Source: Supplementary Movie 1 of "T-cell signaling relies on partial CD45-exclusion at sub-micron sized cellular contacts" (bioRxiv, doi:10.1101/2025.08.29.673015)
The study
The authors film human primary CD8+ T cells on living tumour cells, to examine the early contacts between the two surfaces and how adhesion proteins and T-cell receptor ligands affect them.

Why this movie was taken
It shows the condition without added T-cell receptor ligand and without ICAM-1 (a ligand for a T-cell integrin). A T cell sits on a monolayer of U-2 OS osteosarcoma cells whose own CD58 was replaced by CD58-HaloTag at normal levels. Four panels, left to right: CD58 on the U-2 OS cells (JF549 dye; cyan in overlay), which binds CD2 on T cells, its local accumulation being used to mark close contacts; CD45 on the T cell (SiR-labelled antibody; magenta in overlay), used here as a marker of the T-cell surface; overlay; brightfield. Epifluorescence widefield, maximum-intensity projection of the focal stack (17 planes, 200 nm apart), one stack every 20 s. Printed clock 00:00 to 16:40, read as min:s. Scale bar 5 µm.

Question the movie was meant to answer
Without ICAM-1 or added T-cell receptor ligand, how does the T cell behave on the target surface, and where and when, if at all, does CD58 signal accumulate beneath it?

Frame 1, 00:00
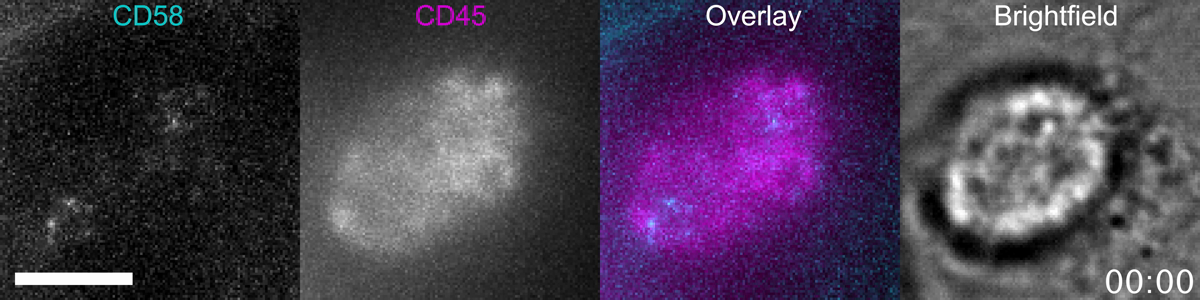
A human CD8+ T cell is already touching the osteosarcoma cell beneath it through a few small close contacts at clock 00:00, so the first touch came before filming. T cells search surfaces by pushing actin-driven ruffles and microvilli through the glycocalyx. Where the membranes come within roughly 15 nm, CD2 on the T cell can bind CD58. Bound CD58 is trapped while free CD58 diffuses in, so a local rise reports a close contact. CD45, a large and abundant phosphatase, outlines the T cell; in other systems it is squeezed out of tight contacts, but a widefield projection through the cell would largely hide that.

With neither ICAM-1 for the integrin LFA-1 nor added T-cell receptor ligand, the movie asks what contact CD2–CD58 and the cell's own motility can support.

The T cell is elongated, about 9–10 µm long, and polarised: CD45 is brighter and lobed at one end, probably ruffled membrane, and smoother toward the other, which carries a bright spot at its tip. Faint CD58 puncta lie beneath both ends, clearest under the smoother one, with little between. The cell therefore has scattered contacts rather than one broad interface. Which end leads, and whether these contacts last, a single frame cannot show.

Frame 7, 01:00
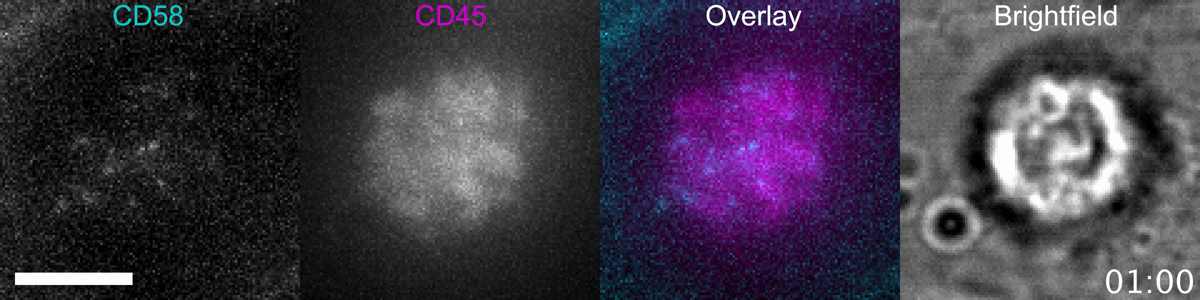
The T cell gives up its elongated shape by pulling in its smoother end, while the lobed end stays roughly where it was. CD45 shortens to a rounder, lobed outline about 7 µm across, so that end probably behaves as a retracting rear, drawn in by actomyosin. The cell has rounded up more than it has travelled.

As this end withdraws, CD58 beneath it condenses into a small bright spot at 00:20–00:40. The spot moves little while the CD45 edge retreats to or past it, suggesting a contact held by a thin retraction fibre too faint to see in CD45. Shrinkage of the contact may crowd the CD2–CD58 bonds together, though a pulled-up fold of target membrane could look similar. By 01:00 the bright spot is gone, consistent with bonds releasing and CD58 diffusing away.

Weak puncta now lie scattered under the cell's middle, where there was little before. The cell is therefore exchanging small contacts within tens of seconds, without yet building a stable interface.

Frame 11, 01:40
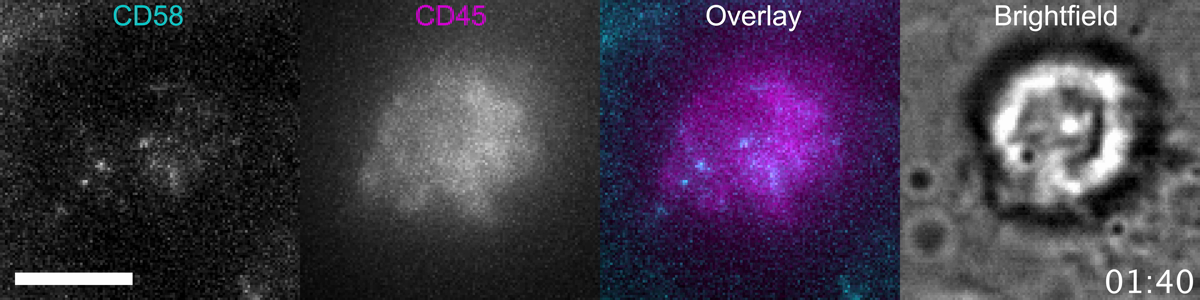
The T cell is now gathering its scattered contacts into two zones about 3 µm apart, while its body stays in place. By 01:20, CD58 puncta cluster under the middle and near one flank. At 01:40 the flank group has resolved into a few sharper spots, while the central patch persists, more diffuse, with a bright spot at its edge. Bonds are probably concentrating where individual microvilli or small folds press down, with CD58 depleted elsewhere or simply not engaged.

The cell surface is remodelling too: CD45's deep lobes soften, and on the flank that holds the sharper spots the outline broadens, with a thin, grey skirt in brightfield outside the bright cell body. This is probably a thin actin-driven protrusion, though a single frame cannot show whether it will last.

The outermost faint spot stays nearly stationary from 01:00 to 01:40, so turnover is uneven: some contact sites last at least 40 s even as neighbours change. No broad continuous interface has formed.

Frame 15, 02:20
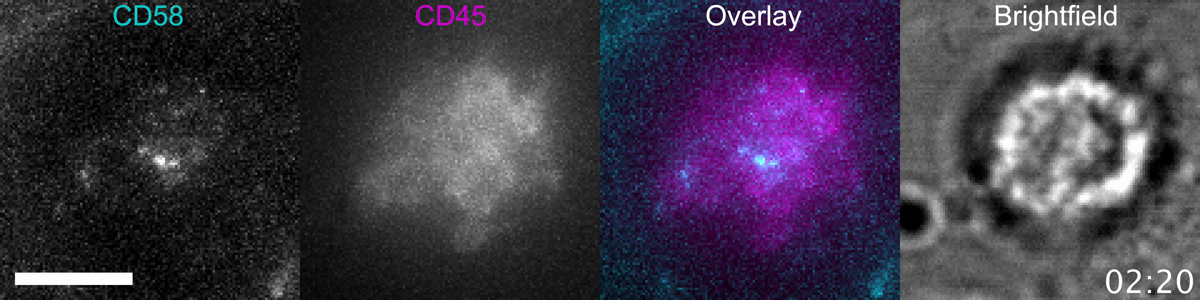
The T cell is shifting its engaged CD58 from the flank to the centre, ending with its strongest contact since the early retraction. At 02:00 separate puncta still sit in both zones. By 02:20 the central ones have given way to a bright chain about 1.5 µm long, while the sharp flank spots have faded to a dim patch. New CD2–CD58 bonds may be forming there as more membrane is pressed down, or existing small contacts may be merging. Twenty-second sampling cannot separate these, and a fold in the target membrane remains possible.

The flank protrusion reaches out about another micrometre by 02:00, then partly withdraws, so it was exploratory rather than a lasting front. Its dim CD45 fits a thin sheet. CD58 stays well behind its tip, so extension alone does not make a detectable contact. Elsewhere, a narrow CD45 projection broadens into a lobe, also without a bright CD58 spot, and the body's edge becomes more scalloped. The cell body barely moves.

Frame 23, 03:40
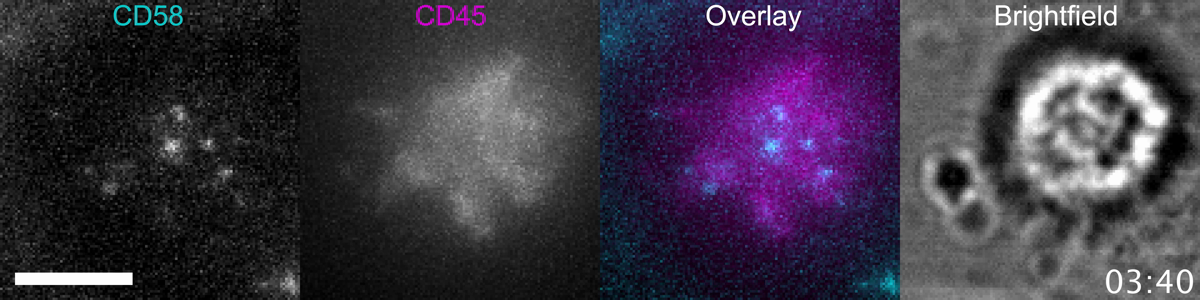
The T cell briefly concentrates its central contact and then breaks it up, so this strong contact does not mature into a stable interface. By 02:40 the CD58 chain has given way to one intense, compact spot, nearly 1 µm from the chain's brightest point. Bonds may have been gathered by moving T-cell membrane, or a new protrusion may have pressed down there; a target-membrane fold remains possible. By 03:00 weaker puncta spread over about 2 µm replace it, and by 03:40 a few separate spots extend away from the flank.

The flank re-extends as a pointed CD45 projection at 02:40, then thins and largely withdraws, while the cell body shifts about 1 µm away from it. Two CD58 spots sharpen there at 03:20 and dim by 03:40, as might happen if lingering contacts were pulled on and then released. A new bright CD45 lobe elsewhere gathers no clear CD58. CD2–CD58 binding is therefore marking changing contacts while the cell keeps probing.

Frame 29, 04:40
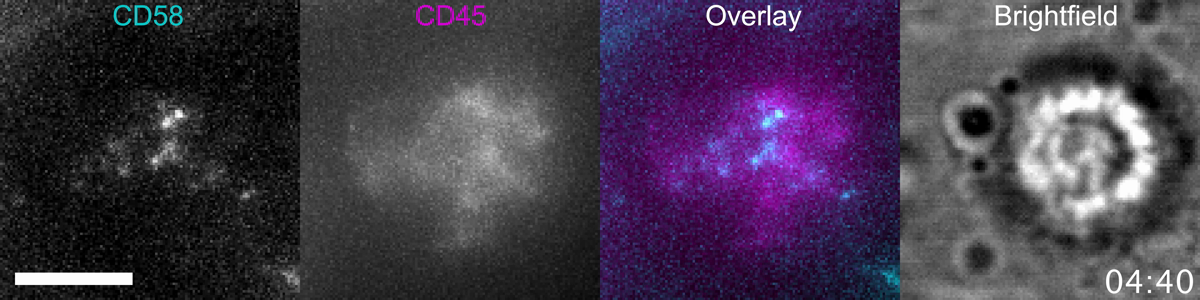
The T cell rebuilds its central contact, so the break-up at 03:40 was not the end of engagement there. CD58 around the brightest central spot widens and brightens by 04:00 and forms an intense short streak at 04:20. By 04:40 that streak has dimmed and loosened, while a second contact about 1.5–2 µm above it roughly doubles in brightness. The upper contact did not split off from the streak: a weaker punctum has stood there since 03:40. Engagement has therefore passed from one held site to its neighbour within a zone that has lasted a minute, probably because adjacent folds or microvilli press down and release in turn.

The cell body slides about 1 µm over the target, but the central zone hardly follows. Contacts therefore seem held relative to the target rather than carried along with the body.

One CD45 lobe pulls in while the flank's thin projection gives way to a broad, dim sheet, probably renewed protrusion. Weak CD58 puncta lie inward of its edge and change between frames, and a new spot appears at the opposite periphery. The contact remains patchy and dynamic.

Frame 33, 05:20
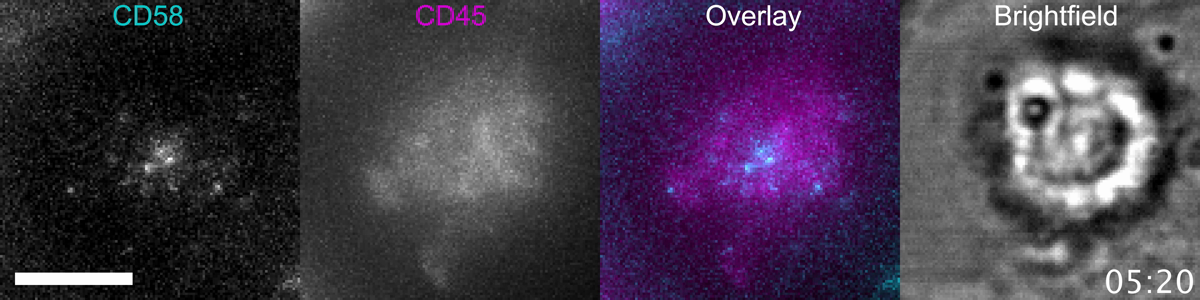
The T cell disperses its contacts and then re-concentrates them, so even two strong central clusters do not commit it to a stable interface. By 05:00 the upper cluster has broken up and about a dozen discrete CD58 puncta span roughly 8 µm, as expected if many microvilli or small folds each press down briefly. By 05:20 most have faded, leaving a hazier patch just over 1 µm wide where the lower cluster was. This site keeps re-engaging, perhaps because nearby membrane stays close enough for CD2 to rebind.

The flank sheet draws in to a compact lobe, with one faint outer punctum lasting from 05:00 to 05:20. Opposite, the peripheral spot brightens, then a dimmer one appears about 1.5 µm further in, either dragged inward or newly formed.

The body shifts slightly, while the CD45 projection opposite lengthens and narrows to a neck with a swollen tip, probably a trailing tether. It shows no clear CD58 spot. The dark sphere in brightfield drifted in from outside, so it is not a vacuole.

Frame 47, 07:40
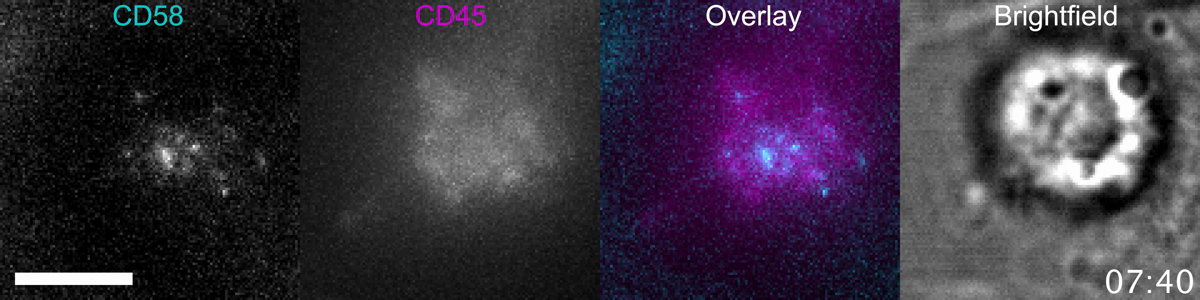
The T cell builds its largest central engagement so far and keeps the zone occupied for about two minutes, although the bonds inside it keep rearranging. A short bright CD58 streak at 05:40 loosens into a hazier patch by 06:00. At 06:20 an intense cluster, over 1.5 µm wide, nearly doubles the signal at this site. By 06:40 it has split into closely packed puncta, which stay gathered at 07:00 and 07:20 and loosen only by 07:40. CD2–CD58 bonds may be rebinding wherever T-cell membrane is pressed down again, so the zone outlasts any one cluster without becoming a smooth, broad interface.

A drifting sphere overlies this site at 05:40 and 06:20, and at 06:00 a bright CD45 spot appears beneath it after it has moved aside. It may therefore exaggerate single-frame peaks, but at 07:00–07:20 it lies at the cell's edge, so the sustained patch does not depend on it.

The trailing CD45 projection withdraws by 06:20, and the flank lobe is then absorbed. A faint CD45 process remains outside the body on that flank from 06:20 to 07:40, probably a retraction fibre or tether, with no clear CD58. A new corner of CD45 extends on that side, with little body displacement.

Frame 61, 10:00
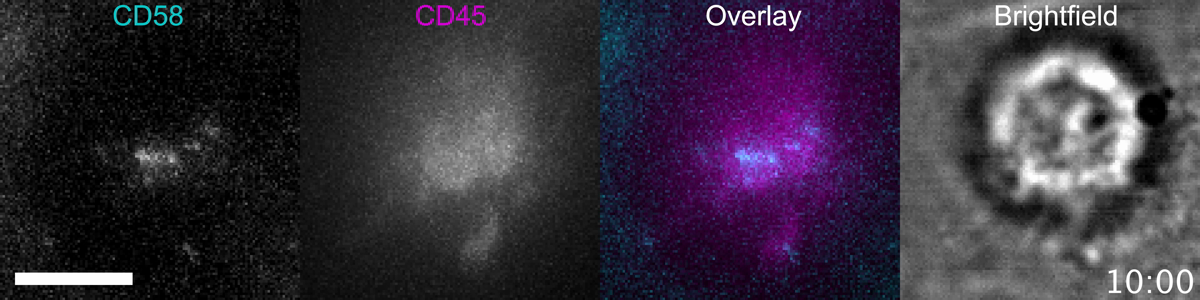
The T cell keeps its central zone engaged throughout this interval and changes mainly how tightly the contact is gathered. CD58 forms a patch at 08:00 and a bright cluster with scattered peripheral puncta at 08:20, then narrows to one intense, compact spot at 09:00 while most peripheral puncta fade. The spot loosens at 09:20, gathers again within 1 µm at 09:40, and by 10:00 is a streak just under 2 µm long with a weak arm beside it. The zone's average signal stays nearly level until 09:40, so bonds are probably being redistributed among neighbouring folds more than gained or lost. At 09:00 no drifting sphere overlies the spot, which argues against an optical cause for this peak.

The CD45 outline draws in on the side that loses its outer puncta, while the rounded body hardly travels. The faint CD45 process on the flank persists, also visible in brightfield at 08:00, and is a thin line at 09:40, so it behaves like a lasting tether.

A lobe appears beyond the lower edge by 09:40 and becomes a narrow-necked projection by 10:00, with a faint CD58 spot near its tip. This one may be touching the target, though one frame cannot show whether that contact lasts.

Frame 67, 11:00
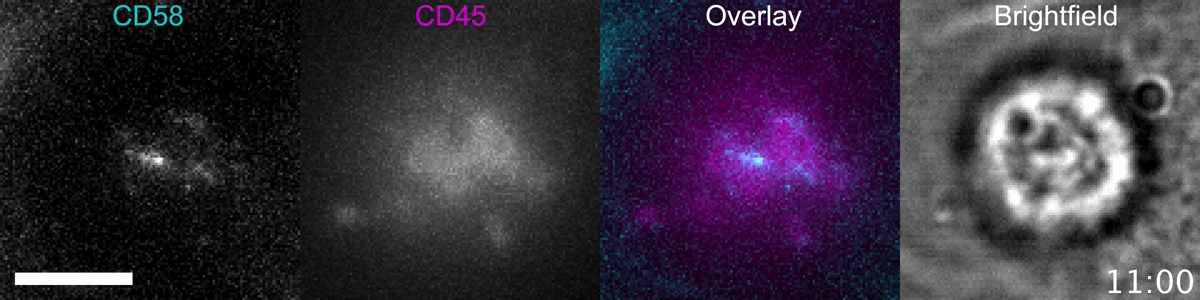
The T cell again draws its central engagement into a tight spot and then lets it spread, at almost the same site on the target. By 10:20 the CD58 streak and its weak arm have resolved into two compact spots about 2 µm apart. The outer one loosens into faint puncta by 10:40, while the central one stays within about 0.3 µm before becoming a short streak by 11:00. Neighbouring contacts thus differ in lifetime, probably because each depends on its own fold or microvillus staying pressed down.

CD58 at the lower projection's tip fades at 10:20, returns at 10:40 and is gone by 11:00 as the projection dims and shortens, suggesting intermittent touching rather than a lasting hold. The thin CD45 process already present on the flank brightens and thickens at 10:20, its tip swelling by 10:40. By 11:00 a small CD45 body, also visible in brightfield, stands there with little visible link to the cell. A swollen tether tip is more likely than shed membrane because the process was there before, and it gathers no clear CD58. The body barely travels, although its CD45 outline becomes more notched and extends along the flank.

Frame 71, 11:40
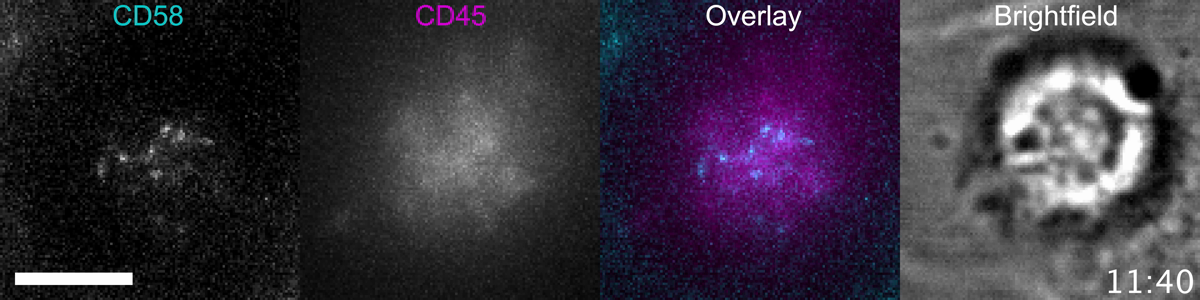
The T cell exchanges its one strong central contact for many small ones. The CD58 streak falls apart into weak puncta by 11:20, while a spot near the flank sharpens and is then lost. By 11:40 about half a dozen discrete puncta form a broken arc nearly 5 µm across. Part of it lies where faint CD58 was already visible at 11:00, so weak sites can strengthen as their neighbours release. Several microvilli or folds are probably pressing down separately instead of gathering into one site.

The small CD45 body at 11:00 gives way to a faint line pointing toward the cell, with matching thin streaks in brightfield at 11:20. This favours a tether over shed membrane. The lower projection compacts, then merges into a more diffuse CD45 outline by 11:40, with only faint CD58 nearby. CD45's notches also soften, through smoothing of ruffles or membrane moving out of focus. The body shifts less than 1 µm, so contacts turn over without real migration.

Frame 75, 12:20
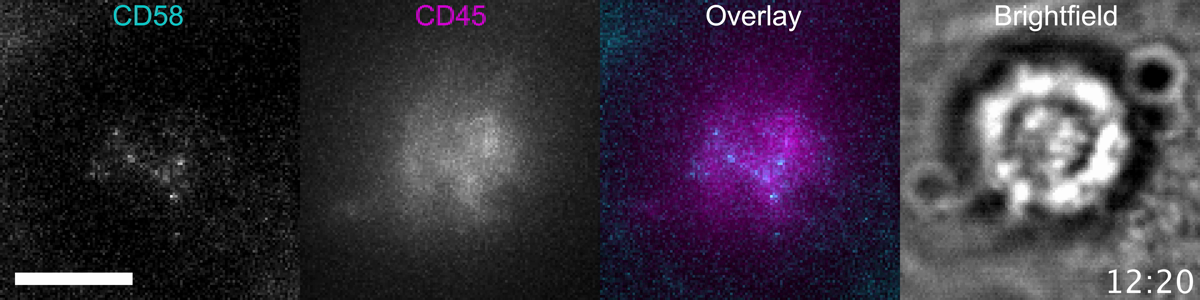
The T cell briefly loosens its arc of contacts, then rearranges them into another patchy set without gathering them into a central cluster. By 12:00 the upper arm of the arc has faded, leaving many mostly weak CD58 puncta and one brighter spot. By 12:20 the signal forms a broken slanting chain nearly 3 µm long, with a new spot at its lower end. Two puncta keep nearly their positions between 12:00 and 12:20, including one close to a site already engaged at 11:40. A few sites are therefore held or re-engaged while neighbours release, probably as separate folds or microvilli press down.

CD45 is more sharply lobed at 12:00, then brightens along the side opposite the tether, so surface ruffling continues. The faint tether still lies outside the body. In brightfield the body shifts about 1 µm toward the tether's side by 12:20, but neither the CD45 outline nor the persistent puncta clearly follow, suggesting leaning rather than migration.

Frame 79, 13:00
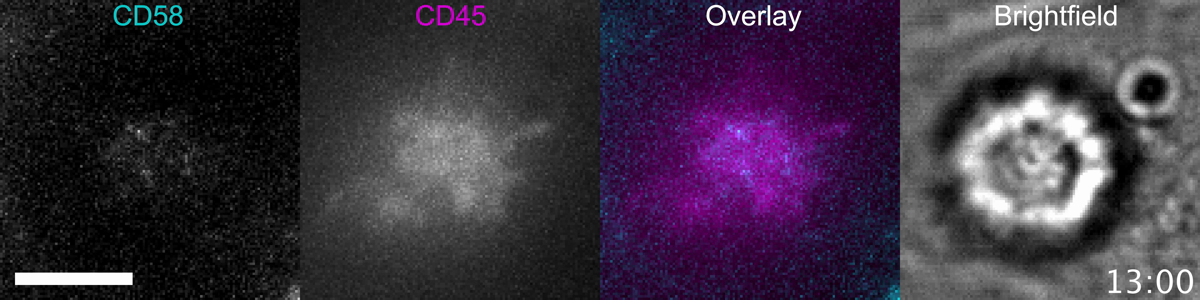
The T cell first splits its contacts into two groups and then lets most of them go, leaving its weakest central engagement in several minutes. By 12:40 the slanting CD58 chain has become two loose groups of puncta, one central and one toward the lower flank, about 3 µm apart. By 13:00 both have faded to scattered weak puncta around one small brighter spot, within the upper group's zone. Forty seconds is ample for bonds to release and CD58 to diffuse away once folds lift.

The body meanwhile leans about 1 µm further toward the tether's side. A CD45 lobe appears there at 12:40 and broadens into a dim, spread outline by 13:00, probably new protrusion, but it gathers no clear CD58. On the opposite side, a thin, straight CD45 process about 2 µm long appears within 20 s, also without CD58. It could be a newly extended filopodium or a retraction fibre left as the body moves off. Membrane reach and bond formation thus remain uncoupled.

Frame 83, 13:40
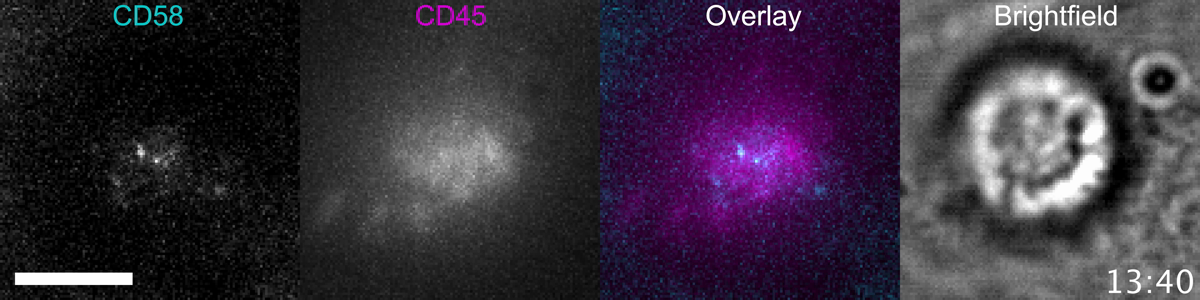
The T cell re-engages its target within 20 s of the lull at 13:00, then switches sites again. By 13:20, CD58 puncta form a broken arch, with a bright patch near one flank and a sharp spot over 2 µm away. By 13:40 both have largely dispersed, and two compact spots less than 1 µm apart lie centrally, close to the upper group's former zone. Since neither lies where a strong 13:20 spot was, new folds probably pressed down as others lifted, although bonds could have been dragged inward. A faint outer spot also appears near the flank.

The straight CD45 process has faded to a barely detectable trace by 13:20, so it was short-lived, as a probing filopodium or a recoiling fibre would be. On the tether's side, the CD45 lobe thins into an arm, then into dim, separate patches, while the body rounds up in brightfield and shifts just under 1 µm, mostly away from that side. That protrusion is probably withdrawing, perhaps leaving retraction fibres, without having made a clear CD58 contact.

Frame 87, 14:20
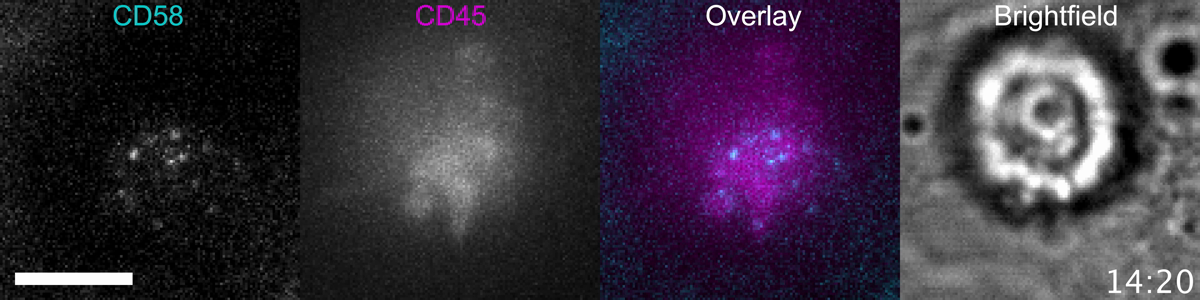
The T cell spreads its engagement from two central spots into many small contacts, again without forming a stable interface. By 14:00 the pair has loosened into a hazier CD58 patch with puncta around it. By 14:20 about ten discrete puncta span roughly 5 µm. One sharp spot returns close to a 13:40 site after dimming, while a weak lower-flank group stays within about 0.5 µm throughout. This fits separate folds or microvilli pressing down, with some sites held and others re-engaged.

The CD45 patches on the tether's side shrink by 14:00 to one small spot well outside the body, then to a faint line at 14:20. The protrusion has withdrawn, probably leaving the tether. By 14:20, CD45 shows a rounded lobe and a pointed projection beyond the lower edge, while the body shifts just under 1 µm the other way. Both carry faint CD58, so they may be touching the target, perhaps as new probes or as attached membrane left behind. The ring now seen within the body in brightfield could be an internal vesicle or an overlying sphere.

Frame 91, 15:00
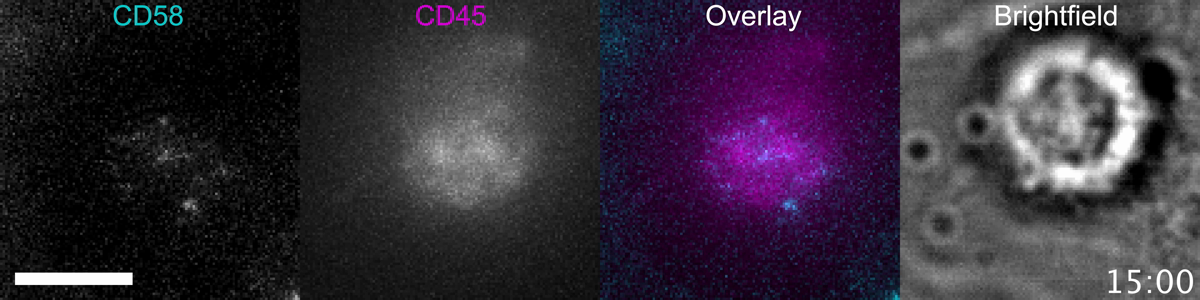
The T cell pulls in its two lower projections and again swaps most of its contacts, holding only single sites for tens of seconds. By 14:40 the CD45 lobe and pointed projection have given way to a rounded outline, and the faint CD58 beneath the point is gone. This favours brief probes that found no lasting hold.

At the same time CD58 forms a sharp spot near the lower edge, less than 1 µm from a weak punctum seen at 14:20, while two other bright spots stand beneath the flank and middle. The flank spot lies within about 0.3 µm of one already sharp at 14:20, so that site has been held or re-engaged. By 15:00 it has vanished and the central one has dispersed into haze, but the edge spot stays within about 0.3 µm. Separate folds or microvilli probably stay pressed down for similar times, each on its own schedule.

In brightfield the body shifts about 1 µm sideways, toward the edge spot's side, whereas the CD45 outline follows much less, again suggesting leaning. The ring disappears within 20 s, leaving its identity unresolved.

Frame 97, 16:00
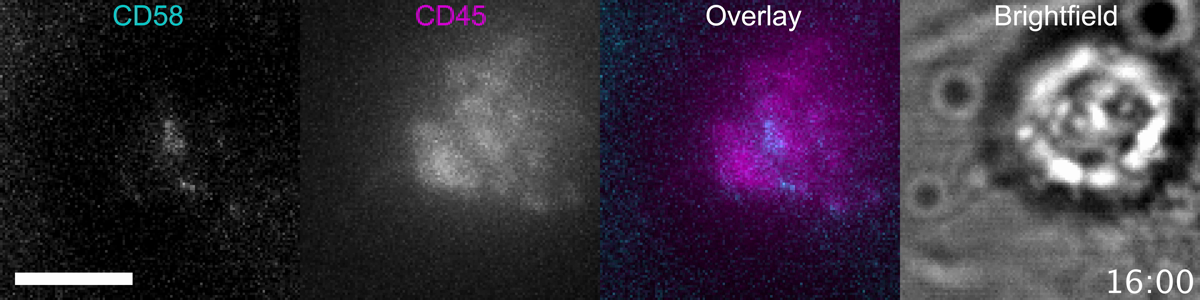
The T cell releases its edge contact and returns to central engagement, then reshapes its surface without building a stable interface. By 15:20 the edge CD58 spot is gone, while two bright spots and a cluster of weaker puncta form centrally, the upper spot close to a site already engaged at 15:00. A flank contact that appears at 15:20 stays in nearly the same place at 15:40, then fades. By 16:00 CD58 forms a broader central patch about 1.5 µm long and a short streak below it, near a 15:20 punctum, so that site was probably held weakly or re-engaged.

CD45 meanwhile divides into a bright lobe and a more extended region separated by a dim cleft. The patch lies beside this cleft, but a membrane fold is as likely as CD45 exclusion in this projection. A thin process also extends at the lower flank, with faint CD58 near its base, perhaps a new probe. The body shifts about 1 µm toward that flank, continuing its lean.

